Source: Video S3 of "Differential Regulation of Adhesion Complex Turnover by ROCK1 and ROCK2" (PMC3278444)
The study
The authors use RNA interference to deplete either of two related kinases, ROCK1 or ROCK2, in human epidermal keratinocytes, and examine adhesion complexes (integrin-based attachments to the extracellular matrix), FAK phosphorylation and cell migration.

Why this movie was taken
It is the ROCK2-knockdown example in a set of three; the other two show non-silencing control and ROCK1-knockdown cells. HaCaT keratinocytes stably expressing ROCK2 shRNA were transiently transfected with mRFP-paxillin, a fluorescent form of a protein found in both small, new and larger, mature adhesion complexes. Cells were plated on fibronectin-coated glass and imaged after 2 hours of adhesion, at 37°C, with a spinning disk head and a 40x objective. Single greyscale panel; bright signal is mRFP-paxillin. Frames are stated to be 20 s apart over 20 min, but the file has only 40 frames, so the exact time covered is unsure. No clock or scale bar is evident in the first and last frames.

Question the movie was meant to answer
How do paxillin-labelled adhesion complexes behave over time in cells depleted of ROCK2?

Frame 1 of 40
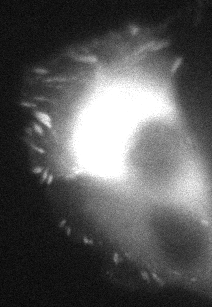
These HaCaT keratinocytes are holding onto fibronectin through integrin clusters, which mRFP-paxillin marks on their cytoplasmic side. Integrins bind the matrix outside and recruit paxillin, FAK and actin-linking proteins inside. In migrating cells generally, small complexes form beneath a protruding edge, then either disassemble quickly or enlarge and elongate along actomyosin bundles. ROCK kinases generally promote that pull, but the isoforms differ: in HaCaT cells, ROCK2 knockdown lowered myosin phosphatase phosphorylation without lowering ROCK1 or phosphorylated myosin light chain, and it increased attachment to fibronectin (PMC2780731). So contractility may be largely kept here, and the movie asks whether complexes still form, mature and come apart normally.

About two hours after plating, the cells are spread and already attached along their free margins. Two nuclei, dark because they contain little paxillin, suggest two touching cells, though one binucleate cell is possible. The upper region carries elongated, mostly inward-pointing complexes, including one broad plaque, so depletion has not abolished larger adhesions. The lower margin has a row of shorter ones, probably younger or under less tension. The intense signal beside the upper nucleus is probably soluble paxillin in thick cytoplasm; it is saturated and would hide any adhesions beneath it. One frame cannot show whether these complexes are stable or turning over.

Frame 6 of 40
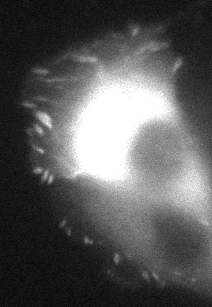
The established adhesion complexes are holding rather than turning over: nearly every paxillin-marked complex seen at the start is still there, in the same place and at a similar angle, after about 100 s at the stated frame interval. The broad plaque and its neighbours neither slide inward nor break up, so their integrins probably remain anchored to fibronectin under a roughly balanced actin pull. One complex on the upper-left margin may have lengthened slightly outward, but the change is small.

The main gain is at the top of the upper cell, where paxillin gathers beside an existing marginal complex. A faint wisp there condenses into a weak spot about three times stronger than before, perhaps a small new attachment forming where the edge has hardly moved.

The short complexes along the lower margin persist too. Nascent adhesions in other cells last only a bit over a minute (PMC7746844), so my earlier suggestion that these are young looks weaker; small but stabilised complexes fit better. Stable outlines do not mean static molecules, since exchangeable paxillin in HeLa adhesions turns over in about 10 s while the integrins stay immobile (PMC2627934). Whether this persistence reflects ROCK2 loss needs the control cells.

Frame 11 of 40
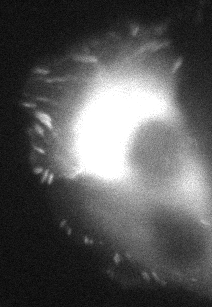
Most adhesion complexes in the ROCK2-depleted cells remain in place, and nearly all of those seen at the start have now lasted about 200 s at the stated interval. The broad plaque and the short complexes along the lower margin keep their positions and angles, so small size here still does not mean short life. The possible outward lengthening at the upper-left margin has not continued, so I would no longer count it as growth.

Turnover begins at single complexes within the plaque group. The faint complex just outside the group loses about a quarter of its paxillin signal and the compact one beside the plaque over a tenth, whereas the plaque loses about a twentieth. Bleaching alone cannot explain that difference, so some local paxillin loss is likely, though slight focus change may add to it. Lower down, the inner member of a close pair begins to extend inward while its outer end stays fixed, as expected when an anchored complex grows along an actin bundle.

The weak spot at the top of the upper cell persists, but no new row of complexes or sustained protrusion follows. Probably the remaining ROCK1, or other myosin activators, supplies enough tension to maintain these attachments, although tension is not measured here.

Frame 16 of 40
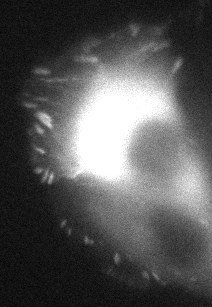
Most established adhesion complexes still hold, now for about 300 s at the stated interval, while single complexes diverge and the thin cell edge shows modest activity. The broad plaque and most short complexes along the lower margin keep their places and angles, so their integrin anchorage seems undisturbed. The outermost complex next to the close pair below the plaque is weakening: it has lost about a quarter of its paxillin since the start, while the inner member of the pair, exposed to the same light, has lost none. That is probably local disassembly rather than bleaching.

On the upper-left margin, a diffuse patch of paxillin becomes clearer over the last few frames, outside an elongated complex. It lacks the sharp streak of an adhesion under tension, so it is probably a small ruffle or early protrusion, where Rac-driven actin assembly folds or extends the membrane. The small lobe on the lower margin changes outline too, but its outer edge does not advance.

This qualifies my earlier picture of a nearly inactive edge: the cells can remodel it locally, but no row of new complexes has followed. Without new anchorage, such extensions often retract, so the patch's persistence will be informative.

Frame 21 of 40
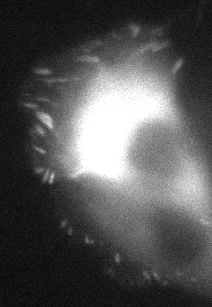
The ROCK2-depleted cells keep most of their adhesion complexes for about 400 s at the stated interval, but one established complex is clearly coming apart. The outermost complex next to the close pair below the plaque loses another fifth of its paxillin and now holds about 60% of its starting signal, while its inner neighbour in the pair keeps all of its own. The complex beside the broad plaque also dims slightly without changing length, and the plaque stays strong. Differences between such close neighbours make general bleaching or defocus an unlikely sole cause and point to release controlled complex by complex.

The diffuse patch on the upper-left margin has not simply faded: it brightens, then gathers into small spots just inside the edge. That looks like a ruffle or thin protrusion leaving small paxillin clusters behind, perhaps weak new attachments, although none is a sharp streak yet. The lower lobe has gained no clear new row of complexes. Near its base, a streak now looks more like separate short spots, perhaps partial disassembly.

Turnover is therefore slow and local rather than absent. The long-lived complexes probably still bear enough actomyosin load to persist.

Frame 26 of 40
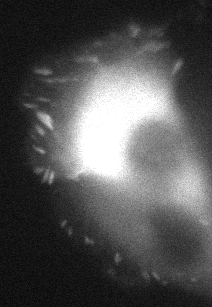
The ROCK2-depleted cells keep most of their attachments for about 500 s at the stated interval, but disassembly continues at the same few sites. The outermost complex next to the close pair now holds about half its starting paxillin, while the pair's inner member stays bright and is slightly longer toward the cell interior. Side by side, one complex is being dismantled and another reinforced, so local control rather than a cell-wide change probably decides their fate. The complex beside the broad plaque stays at its reduced level, neither recovering nor disappearing.

Along the lower margin, the smallest, faintest spot fades into background, while the brighter members of the row and the plaque keep their grip on fibronectin. A weak complex can thus be lost without the edge retracting.

Along the upper margin, a small spot left by the earlier patch remains, now weaker, and the long inner streak becomes softer, perhaps through paxillin loss, though slight defocus fits too. The ragged fold where the bright cytoplasm meets the lower cell keeps changing shape without adding complexes, suggesting local membrane or cortical movement. The lower lobe holds a faint spot near its outer edge, but no new row follows. Long-lived anchorage with little protrusion still describes these cells best.

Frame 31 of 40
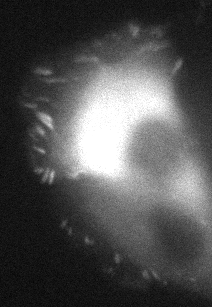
The ROCK2-depleted cells still keep most of their adhesion complexes for about 600 s at the stated interval, and what remodelling there is stays within individual complexes. The broad plaque and most of the lower-margin row hold their positions and angles, so integrin anchorage outlasts any paxillin exchange within them. The inner member of the close pair has extended further inward with its outer end fixed, while the weakened complex next to it pauses at about half its starting signal.

One long thin complex near the upper-left margin appears to shorten: its faint inner tail fades while its outer part stays put. That fits paxillin leaving the inner end, perhaps as local actin pull changes, rather than the whole complex sliding.

Just outside the complex beside the plaque, a thin oblique streak begins to gather paxillin near where a faint diffuse complex faded earlier, so an attachment may be reforming at that site. The complex beside the plaque itself stays at its reduced level.

The saturated cytoplasmic area also shrinks gradually, which probably reflects bleaching, so part of the fading in the long complex, and the softening I noted along the upper margin, may not be disassembly. The lower lobe shifts faintly, without a new row of complexes.

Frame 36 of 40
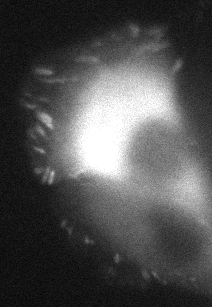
The ROCK2-depleted cells keep most of the same adhesion complexes for about 700 s at the stated interval, and the changes remain inside single complexes. The broad plaque holds its place and angle, so the integrins there probably stay engaged with fibronectin while actin pull remains near balance. The inner member of the close pair reaches about one and a half times its starting length, still growing inward from a fixed outer end. The thin streak just outside the complex beside the plaque strengthens despite bleaching, so paxillin is probably being recruited there.

The long thin complex at the upper-left margin shows its faint inner tail again, so the shortening I described last time was probably a fluctuation in paxillin content or focus. Its outer end is the part now fading. A faint spot near the margin above the plaque is slightly clearer, but it is too weak to call a new adhesion.

Along the lower margin, one short complex beside the lobe dims and the lobe's edge grows fainter. The saturated cytoplasm shrinks too, so bleaching may explain much of this. The lobe has still not produced a row of lasting attachments.

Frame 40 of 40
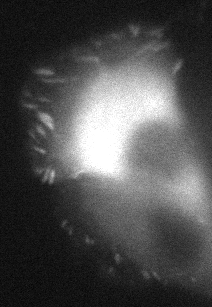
The ROCK2-depleted cells end the movie on most of the adhesion complexes they began with, after about 780 s at the stated interval. The broad plaque and the lower-margin row keep their places and angles, and the short complexes beside the lobe remain, so the dimming I noted last time was not complete disassembly. The outermost complex next to the close pair is the clearest exception: it ends with about a third of its starting paxillin, against about 70% for the plaque and nearly all for the pair's inner member. The thin streak outside the complex beside the plaque remains, as does the weak spot above the plaque. The faint spot inside the lobe persists, perhaps as one small attachment, while the lobe's outer edge fades without advancing. Over the whole movie the complexes have drawn together toward the cell centre by only about 1%.

Assembly and disassembly are therefore slow and confined to single complexes, and the cells hardly move. One possible explanation is that remaining ROCK1 maintains enough tension to stabilise complexes, while losing ROCK2 impairs a release step, such as FAK-dependent disassembly or local changes in contractility. Low protrusion alone could also slow turnover. The control and ROCK1-knockdown movies are needed to tell whether this stability is related to ROCK2 loss.

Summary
HaCaT keratinocytes hold fibronectin through integrin clusters, which paxillin joins on the cytoplasmic side. Actomyosin helps such clusters enlarge, and migrating cells must also release them. In HaCaT cells, ROCK2 knockdown left ROCK1 and myosin light-chain phosphorylation intact and increased attachment to fibronectin (PMC2780731). Here, complexes were already established about 2 h after plating. Most, including the broad plaque and the lower-margin row, stayed for all 40 frames, about 780 s at 20 s per frame (nearer 20 min if the frames are 30 s apart).

Remodelling was slow and local. One complex below the plaque fell to about a third of its starting signal, while the inner member of the adjacent pair kept its signal and grew inward by about half its length. The upper-left complex also lengthened inward, by about a quarter. Weak spots gathered along the upper margin (frames 1–7 and 15–21) and persisted. The faintest lower-margin spot was lost by frame 25. The lower lobe faded without advancing. The unsaturated cytoplasm lost about 14%, so bleaching explains some dimming but not these differences between neighbours.

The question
In this field, most paxillin-labelled complexes are long-lived and nearly stationary, with few gains or losses. ROCK2 depletion did not prevent large complexes from being present, persisting or elongating.

Beside the other two movies, this cell looks the most stable. Allowing for bleaching, about 2–3 of 35 detected complexes were lost, against 11–12 of 40 in the control cell and 4 of 17 in the ROCK1-depleted cell; the control also built new short complexes in a protruding edge. This fits slower turnover after ROCK2 loss but does not prove it: each movie shows one field, the control bleaches faster, and many of its complexes are faint over bright cytoplasm. Persistence alone is not abnormal, since mature adhesions in untreated U2OS cells lasted about 55 min (PMC3726642). Impaired FAK-dependent release is one possible mechanism, but neither phosphorylation nor tension is visible.

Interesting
1. Most small complexes on the lower margin last as long as the broad plaque (frames 1–40); only the faintest is lost. Size is therefore a poor guide to lifetime here. They may be stabilised without growing, perhaps under low tension. I am confident of their persistence, not the cause. Tension sensors and zyxin co-imaging, with ROCK1 inhibition, would test it.

2. Spots emerge along the upper margin without clear edge advance (compare frames 1, 7, 21 and 40). Assembly may be uncoupled from protrusion, a ruffle may leave clusters behind, or a thin edge may have settled into focus. Confidence is low to moderate. TIRF imaging of paxillin with a membrane marker would separate these.

3. Neighbouring complexes below the plaque have opposite fates: one is steadily dismantled while the inner member of the pair beside it elongates. Nearer the plaque, a faint complex fades by frame 20 and a thin streak gathers at the same site by frame 36. Release may be controlled complex by complex, through local actin pull or microtubule targeting. I am confident of the opposite fates, less so of the reforming streak. Imaging actin and microtubules, plus FRAP and shRNA-resistant ROCK2 rescue, would test it.

